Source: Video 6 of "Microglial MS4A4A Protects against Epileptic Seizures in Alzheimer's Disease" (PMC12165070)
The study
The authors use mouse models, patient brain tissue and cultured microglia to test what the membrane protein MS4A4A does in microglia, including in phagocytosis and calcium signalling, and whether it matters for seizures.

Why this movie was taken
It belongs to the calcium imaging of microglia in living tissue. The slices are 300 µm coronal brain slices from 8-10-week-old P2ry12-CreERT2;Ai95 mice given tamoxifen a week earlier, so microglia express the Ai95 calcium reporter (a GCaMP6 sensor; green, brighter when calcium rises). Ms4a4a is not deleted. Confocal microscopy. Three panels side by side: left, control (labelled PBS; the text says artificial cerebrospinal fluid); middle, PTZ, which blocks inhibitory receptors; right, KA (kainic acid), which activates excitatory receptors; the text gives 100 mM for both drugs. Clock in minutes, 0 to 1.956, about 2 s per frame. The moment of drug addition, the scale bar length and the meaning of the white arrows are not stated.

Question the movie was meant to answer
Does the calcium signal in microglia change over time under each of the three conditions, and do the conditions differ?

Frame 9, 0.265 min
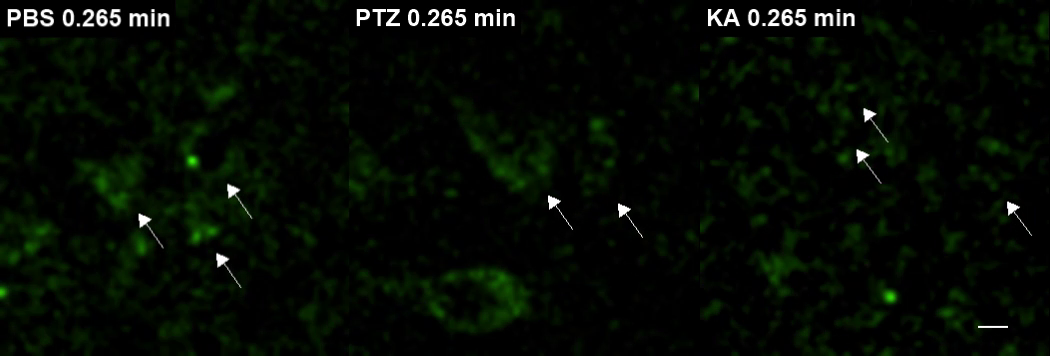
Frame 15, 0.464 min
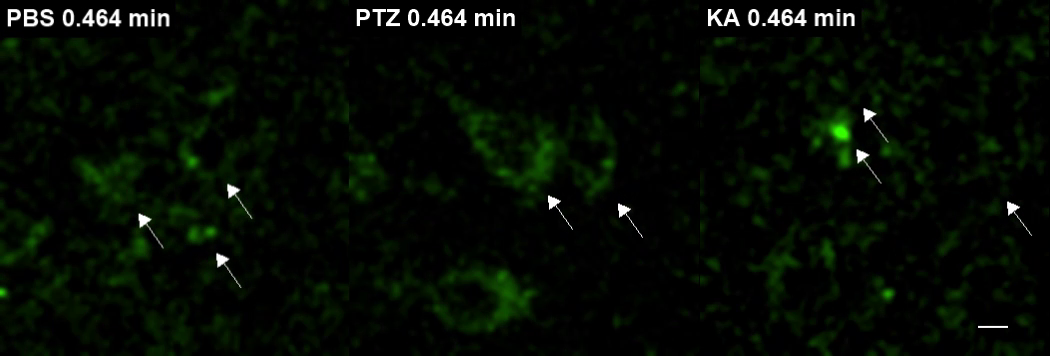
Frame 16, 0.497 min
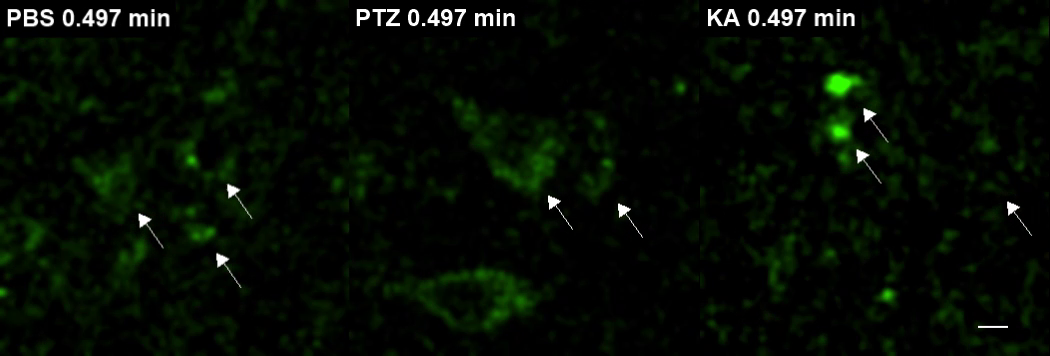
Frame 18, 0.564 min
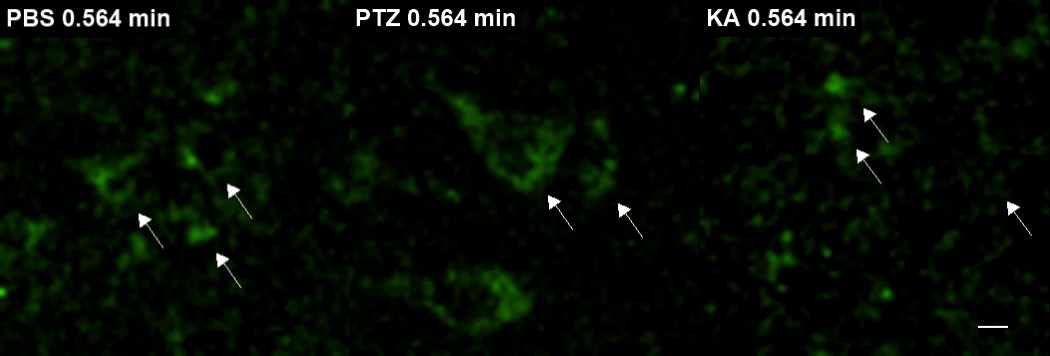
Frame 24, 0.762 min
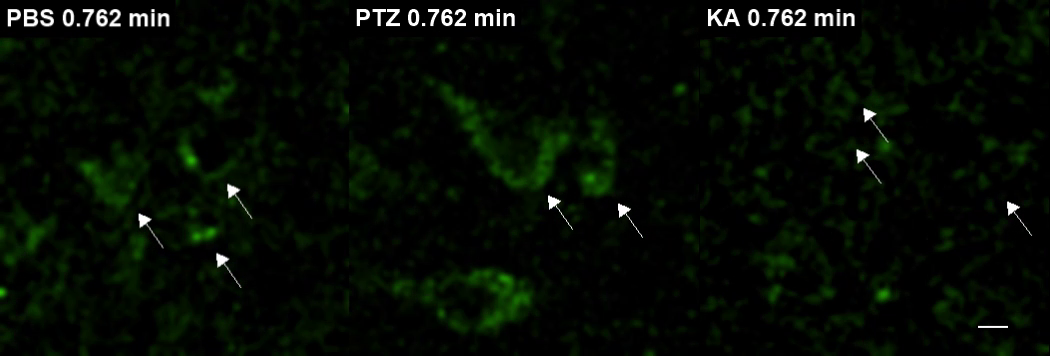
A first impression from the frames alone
The patches of the first kainate event lie roughly on one line, like beads on a single process. The upper site, lower site, weak patch and distant patch fall roughly on one line. They start within about one frame of each other and fade together, with faint haze only between the two main sites. Scattered cells answering a diffusing signal need not line up. A microglial process dipping in and out of the plane, microglia along a capillary, or varicosities of one neurite with off-target reporter would all give this geometry. Near-simultaneous onset over such a distance, with loss in one frame, also suits a neurite, which would change the cell-type reading.

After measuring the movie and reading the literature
Kainate calcium flash at spots roughly in line
In one kainate-treated brain slice, four small spots in a rough column lit up once within about two seconds of each other, but the line is little better than chance and one spot later lit up strongly alone, so the movie cannot show that they belong to one fibre or which cell type they are.

What cannot be tested comes first. There is no z-stack, cell marker, tetrodotoxin test, faster recording or second kainate slice, so neither connection between the spots nor their cell type can be settled. None of the other five movies shows a slice.

What is seen is one event. Of three clear flashes in the kainate panel, one lights several places. Four spots rise in frames 15-17. The distant one, which the first reader feared might be noise, is 13 sd above its own background and over twice the highest value in 23 quiet windows; no fifth spot stands out. The weak patch is less secure. Control and PTZ panels show nothing comparable.

The line carries little weight. Once two spots set an axis, a random far spot fits as well in about 10% of placements, or 3% if the weak patch is also free. The lower site has a real halo, but it spreads left as well as up, and strips between the two main sites stay dark. The patches do not fade strictly together: the weak one ends first and the distant one last.

Timing says more. Three of four spots are up in frame 15; the upper one, nearer to the lower site than the distant one is, appears a frame later. One even wave from the lower site would give the opposite order, though a wave from the far end, unequal sensitivity or hidden three-dimensional routes would not. Later the upper spot is active in 22 of 22 frames (39-60) while its three partners are active in none. A fibre carrying all-or-none spikes should have lit its other beads, unless beads block spread, as reported after excitotoxic stress in immature neurons.

My best reading, inferred at about 45%, is microglial compartments recruited together once. The nearest paper opened reports kainate-raised calcium in microglial processes, with microdomains and later synchronous waves; another finds process events mostly local and limited by branch points. Published P2ry12-CreER tests found no neuronal recombination with two reporters, but this line and reporter differ. A neurite (25%) and several cells sharing a signal (20%) remain open, so the first reader's cell-type doubt is neither supported nor removed.

The source paper shows only mean traces in Figure 5E, flat at this event's time, with no geometry. What remains new is one short co-activation with an unexpected order, in one slice.

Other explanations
1. ONE NEURITE WITH OFF-TARGET REPORTER, seen as varicosities (about 25%). Seen for: 3 of 4 spots in one frame, brief, bead-like. By eye, PTZ profiles are teardrop-shaped with a dark centre, but a cultured microglia in Video 2 also tapers with a dark nucleus, so this does not discriminate. Against: U starts a frame late, then acts without the others in 22 of 22 frames. Rescue: excitotoxic dendritic beads can block spread (PMC12502544; developing neurons, NMDA/4-AP). No neurite marker.

2. SEVERAL CELLS OR PROCESSES ANSWERING A SHARED SIGNAL (about 20%). For: dark gap, independent later activity, chance-level alignment. Against: one even wave from L should reach U (1.6 bars) before D (4.1 bars), the reverse of what is seen; a wave from the distant end, unequal sensitivity or a network burst escapes this.

3. CELLS OR PROCESSES ALONG A CAPILLARY (about 5%). Fits a column; no vessel marker.

4. ARTEFACT (about 5%). Noise excluded for D by 23 null windows, less securely for W. No repeated frames (smallest mean frame difference 5.4). Line-scan shear could make only the U lag: it needs onset between the U and L rows, and L is already at peak with unshifted centroid in frame 15. Scan timing is unstated, so this is unlikely, not excluded.

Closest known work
Nearest: PMC7402678 (opened). Awake mice: kainate seizures increase microglial process calcium in distinct microdomains; later in epilepsy development processes and soma are synchronised with spreading waves. Same: kainate, compartments, occasional co-activation. Differs: in vivo, GCaMP6s, traced cells, recorded after a first seizure. Left as new: only a single 1-2 frame co-activation with a nearer site lagging a farther one, followed by solo activity, cell type unknown.
PMC12772526 (opened): process events mostly local, propagating ones pause at branch points; in vivo with visible cells.
PMC10791787 (opened): slices; transients about 5 times more frequent in processes than somata; no kainate in passages read.
PMC12502544 (opened): excitotoxic dendritic beads hold high calcium and stop dendritic spread; neurons, immature tissue.
PMC10153116 (opened): no neuronal recombination in P2ry12-CreER with Ai9 or YFP; sparse neuronal label only with iSuReCre, attributed to its locus; Ai95 not tested in passages read.

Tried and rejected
Distant patch as noise: rejected. Off-column partners: none above noise. Strand at rest: none visible; a thin or out-of-plane link would be missed. Drift creating a new late U site: rejected, about 3 px residual. First null windows contaminated by a drifting bright spot; redone after drift correction.
Went against my reading or first draft: (a) my first U-L box (z 1.2) was too coarse and I called the haze absent; finer boxes show a real halo above and left of L, with the dark gap only at rows 104-108; (b) D outlasts the others, W ends early, so they do not fade strictly together; (c) W is the weakest site and sits where quiet-time fluctuation occurs; (d) one L-D control corridor reached 3.1; (e) D touched 3.2 sd once in quiet frame 12; (f) 2 of 3 KA flashes are single-site, so multi-site firing is not typical.

